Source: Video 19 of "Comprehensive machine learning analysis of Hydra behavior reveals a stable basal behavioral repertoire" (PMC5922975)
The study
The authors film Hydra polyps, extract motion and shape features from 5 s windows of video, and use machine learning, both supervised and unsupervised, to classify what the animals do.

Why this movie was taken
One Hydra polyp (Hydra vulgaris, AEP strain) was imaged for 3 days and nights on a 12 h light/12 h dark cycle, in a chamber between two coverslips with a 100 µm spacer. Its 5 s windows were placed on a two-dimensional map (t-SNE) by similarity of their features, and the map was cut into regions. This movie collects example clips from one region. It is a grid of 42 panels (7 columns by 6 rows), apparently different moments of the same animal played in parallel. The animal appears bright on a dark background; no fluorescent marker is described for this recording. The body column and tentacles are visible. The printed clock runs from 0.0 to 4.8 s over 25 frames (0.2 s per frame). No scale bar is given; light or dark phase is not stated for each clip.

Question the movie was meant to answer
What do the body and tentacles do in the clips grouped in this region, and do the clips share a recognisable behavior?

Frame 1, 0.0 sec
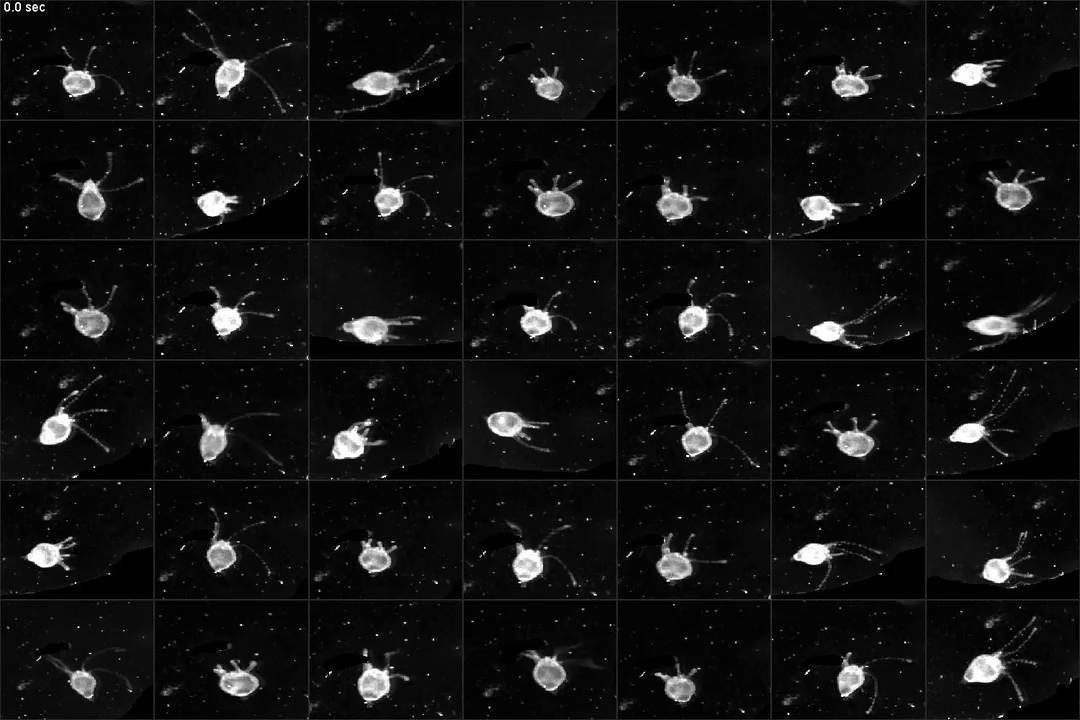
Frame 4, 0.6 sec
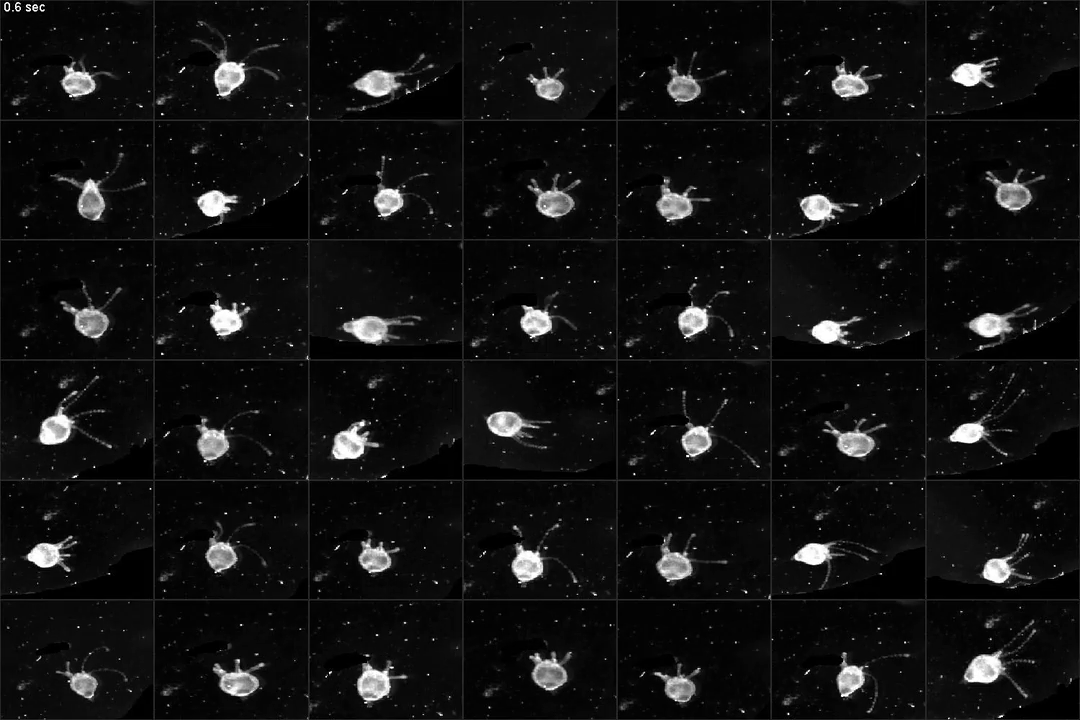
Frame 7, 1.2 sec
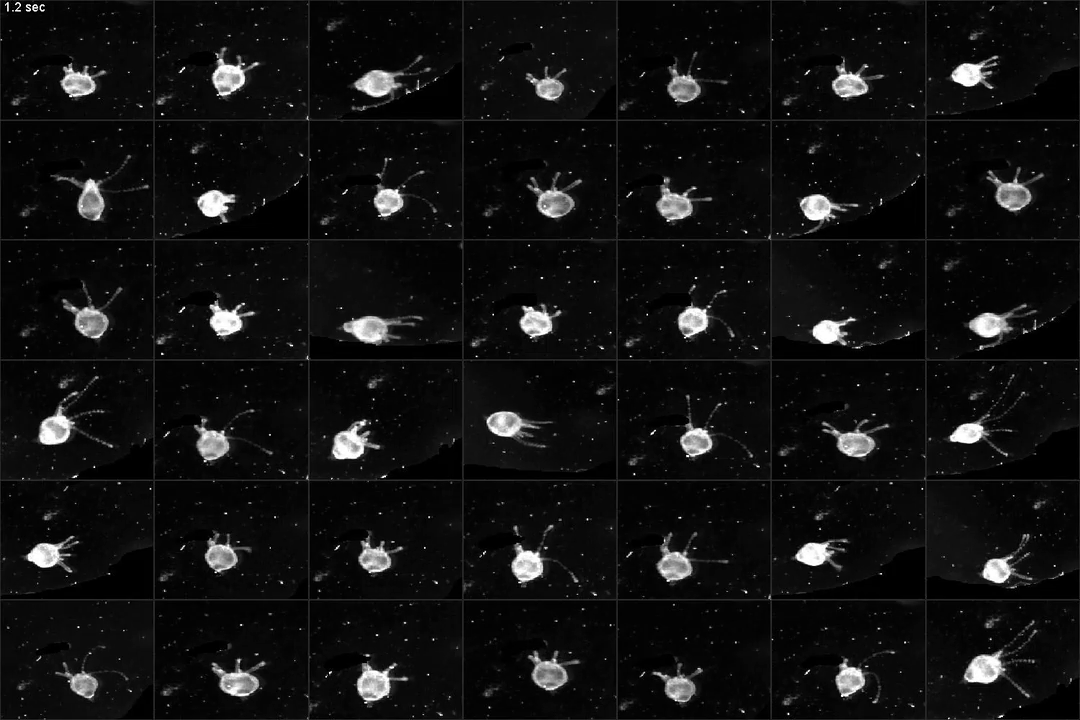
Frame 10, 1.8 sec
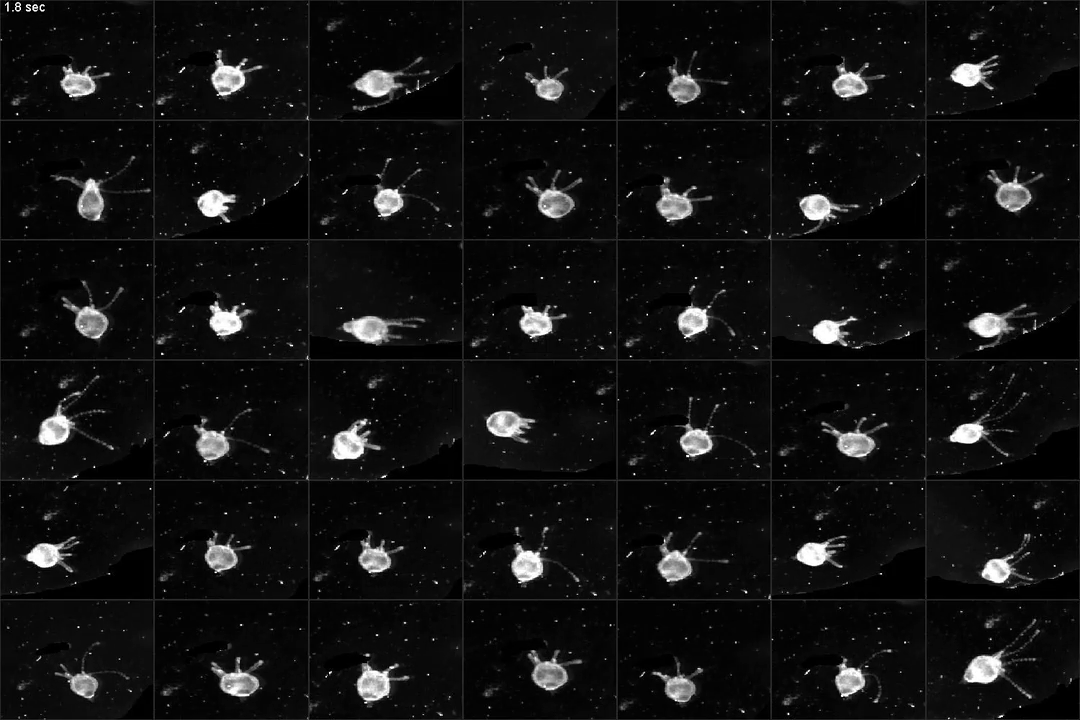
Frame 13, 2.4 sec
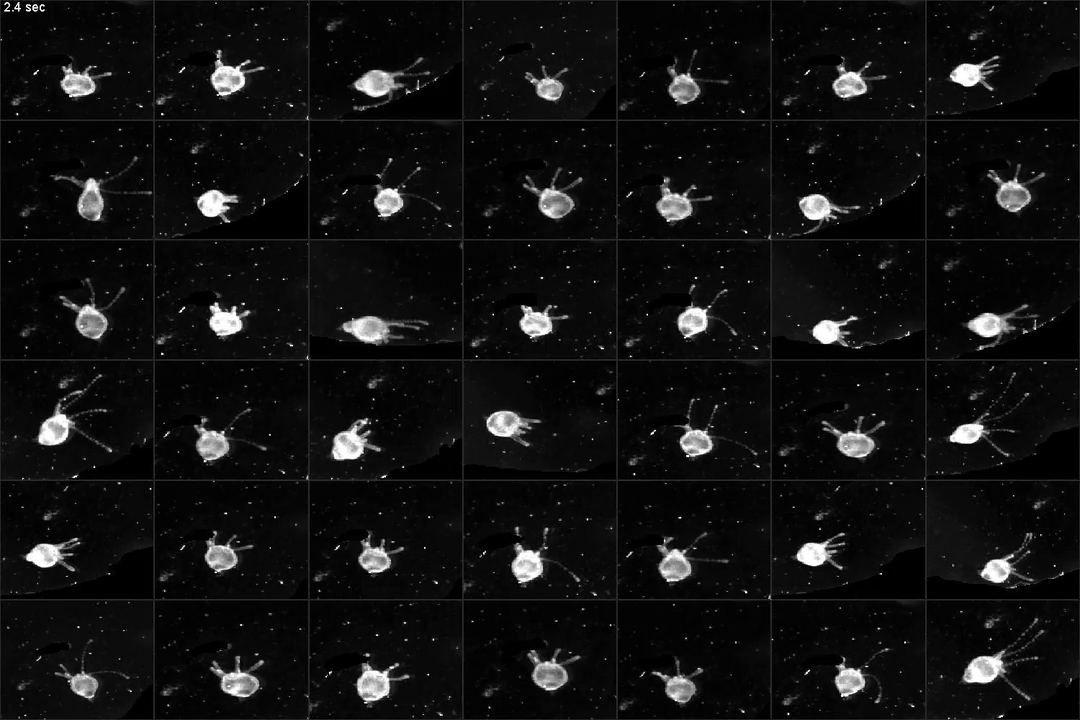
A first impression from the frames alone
Strokes crowd into the start of the 5 s windows, so the map region may sort contractions by phase. About sixteen polyps pull in tentacles or body by 1.2 s, but only a handful of strokes occur in the remaining 3.6 s. The clips are separate moments of one animal. If windows were cut without regard to behavior, a stroke should be equally likely at any time within them. The excess of early strokes suggests that the region collects windows with a contraction just before or at the start, followed by recovery. Neighbouring regions would then hold the same act with a later stroke. The map would be dividing one motor act by where the window cut falls, not separating two behaviors.

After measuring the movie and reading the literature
Hydra clips mostly show recovery after early contractions
Of 42 five-second Hydra clips that a computer grouped as "contraction while already contracted", 20 show a clear contraction and 16 of those come within about the first second, while most clips show tentacles growing back; whether the grouping depends on where each clip was cut could not be tested.

What could not be tested comes first. Whether the map sorts contractions by phase needs the full recording: stroke times for all windows in the region, and the same events re-cut with a shifted grid. Neither is possible from 42 displayed clips, whose selection rule I did not find. No clip in Video 19 with a scored stroke could be joined to a clip in another region (0 of 20).

What is seen is narrower. A contracted Hydra makes brief pulses in which its tentacles jerk in, then regrow. In Video 19, which the authors label as pulses in the contracted state, 20 of 42 clips have a clear stroke and 16 of those 20 are under way or finished by about 1.2 s (scored by eye and not blind). An automated measure puts 14 of 18 in the first quarter. Nine clips are already moving at frame 1; allowing for that edge effect leaves p of about 0.0001, and onsets inside the window alone give 7 of 11, p=0.008. Fading background change, probably compression, biases raw motion early, but visible tentacle retraction cannot come from it. Tentacle area grows late in 35 of 42 clips; body length grows in only 20.

Links between clips show that windows are laid end to end and that some continuous sequences are divided between regions. One tentacle recovery runs from Video 19 into Video 15, and a late contraction in Video 20 is followed by recovery in Video 15. Against this, 15 of 20 usable links stay within one region.

The stronger claim, one act split only by phase, is not supported. Video 18 starts with long bodies (aspect ratio 2.72 against 1.42) that shorten, while Video 19 stays short. No opened movie contains late pulses of a contracted animal, and 4 of 20 strokes within Video 19 are late. Large inward shifts in Video 15 were also all early, but only 3, so the excess may not be unique to Video 19.

The paper names hard window boundaries and checks overlapping windows on its 50-animal data; Fig 5, the figure of this recording, shows no timing. Features are pooled without direct temporal modelling, so some dependence on the cut is plausible. B-SOiD shifts frames to refine transitions. I put a contribution of the cut at about 55%, as the only cause about 10%. This is a modest caution about method, not a new behavior.

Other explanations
(a) Paper's reading, a distinct subtype defined by contracted state: posture differs from Video 18 at frame 1. As a description of what these clips have in common this is supported; as "individual contraction events" it fits 20 of 42 clips. About 30% that posture and recovery explain the grouping with no meaningful dependence on the cut.
(b) Selection of the 42 displayed clips (rule not found in the text read): could create the early excess. About 15%; not testable.
(c) Strokes already moving at frame 1 inflate the early bin: real for 9 of 16, but the excess remains after correction.
(d) Compression: real, but tentacle retraction is seen directly; excluded as sole cause.
(e) 15-frame feature tracks may weight the window unevenly, so late strokes are encoded differently: untested, and would be one form of dependence on the cut.
(f) Non-independent clips: one Video 19 pair is consecutive (r3c1 -> r2c1), neither with a stroke.
The percentages are judgements, not calculations, and (e) overlaps the best explanation.

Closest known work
Nearest: PMC5922975 (source, opened). Same data; names hard window boundaries and checks overlapping windows on another data set. What is left as new: the counted early excess in this one region (16/20 strokes) and the few links showing continuous sequences divided between displayed regions. PMC8408193 (B-SOiD, opened by keyword): shifts the sampling start frame by frame to place transitions more precisely; pose data of other animals; it does not test regions sorted by phase. PMC7452734 (Hydra contraction bursts, opened by keyword): only a reference passage returned, so it tests nothing here. PMC11245396 and PMC11302674: search openings only. Searches: checks.

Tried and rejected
Raw frame difference as timing measure: rejected, background change decays and stroke-free Video 17 gives early maxima. Body length as stroke marker: 5 panels in Video 19 against 32 in Video 18, so it works for whole-body shortening but misses tentacle strokes. Prominence-based peaks: accepted small interval-1 peaks; replaced by a signed size threshold. Linking clips by first and last frame: unreliable for resting Video 17; the correlations are not a calibrated test, and the Video 19 to 15 link (0.977) is below its own frame-to-frame value (0.989). A folder believed to be Video 12 was on disk and entered the link search only. First submission said one pulse-and-recovery sequence ran from Video 19 to Video 15; the Video 19 clip has no scored stroke, so that was withdrawn.

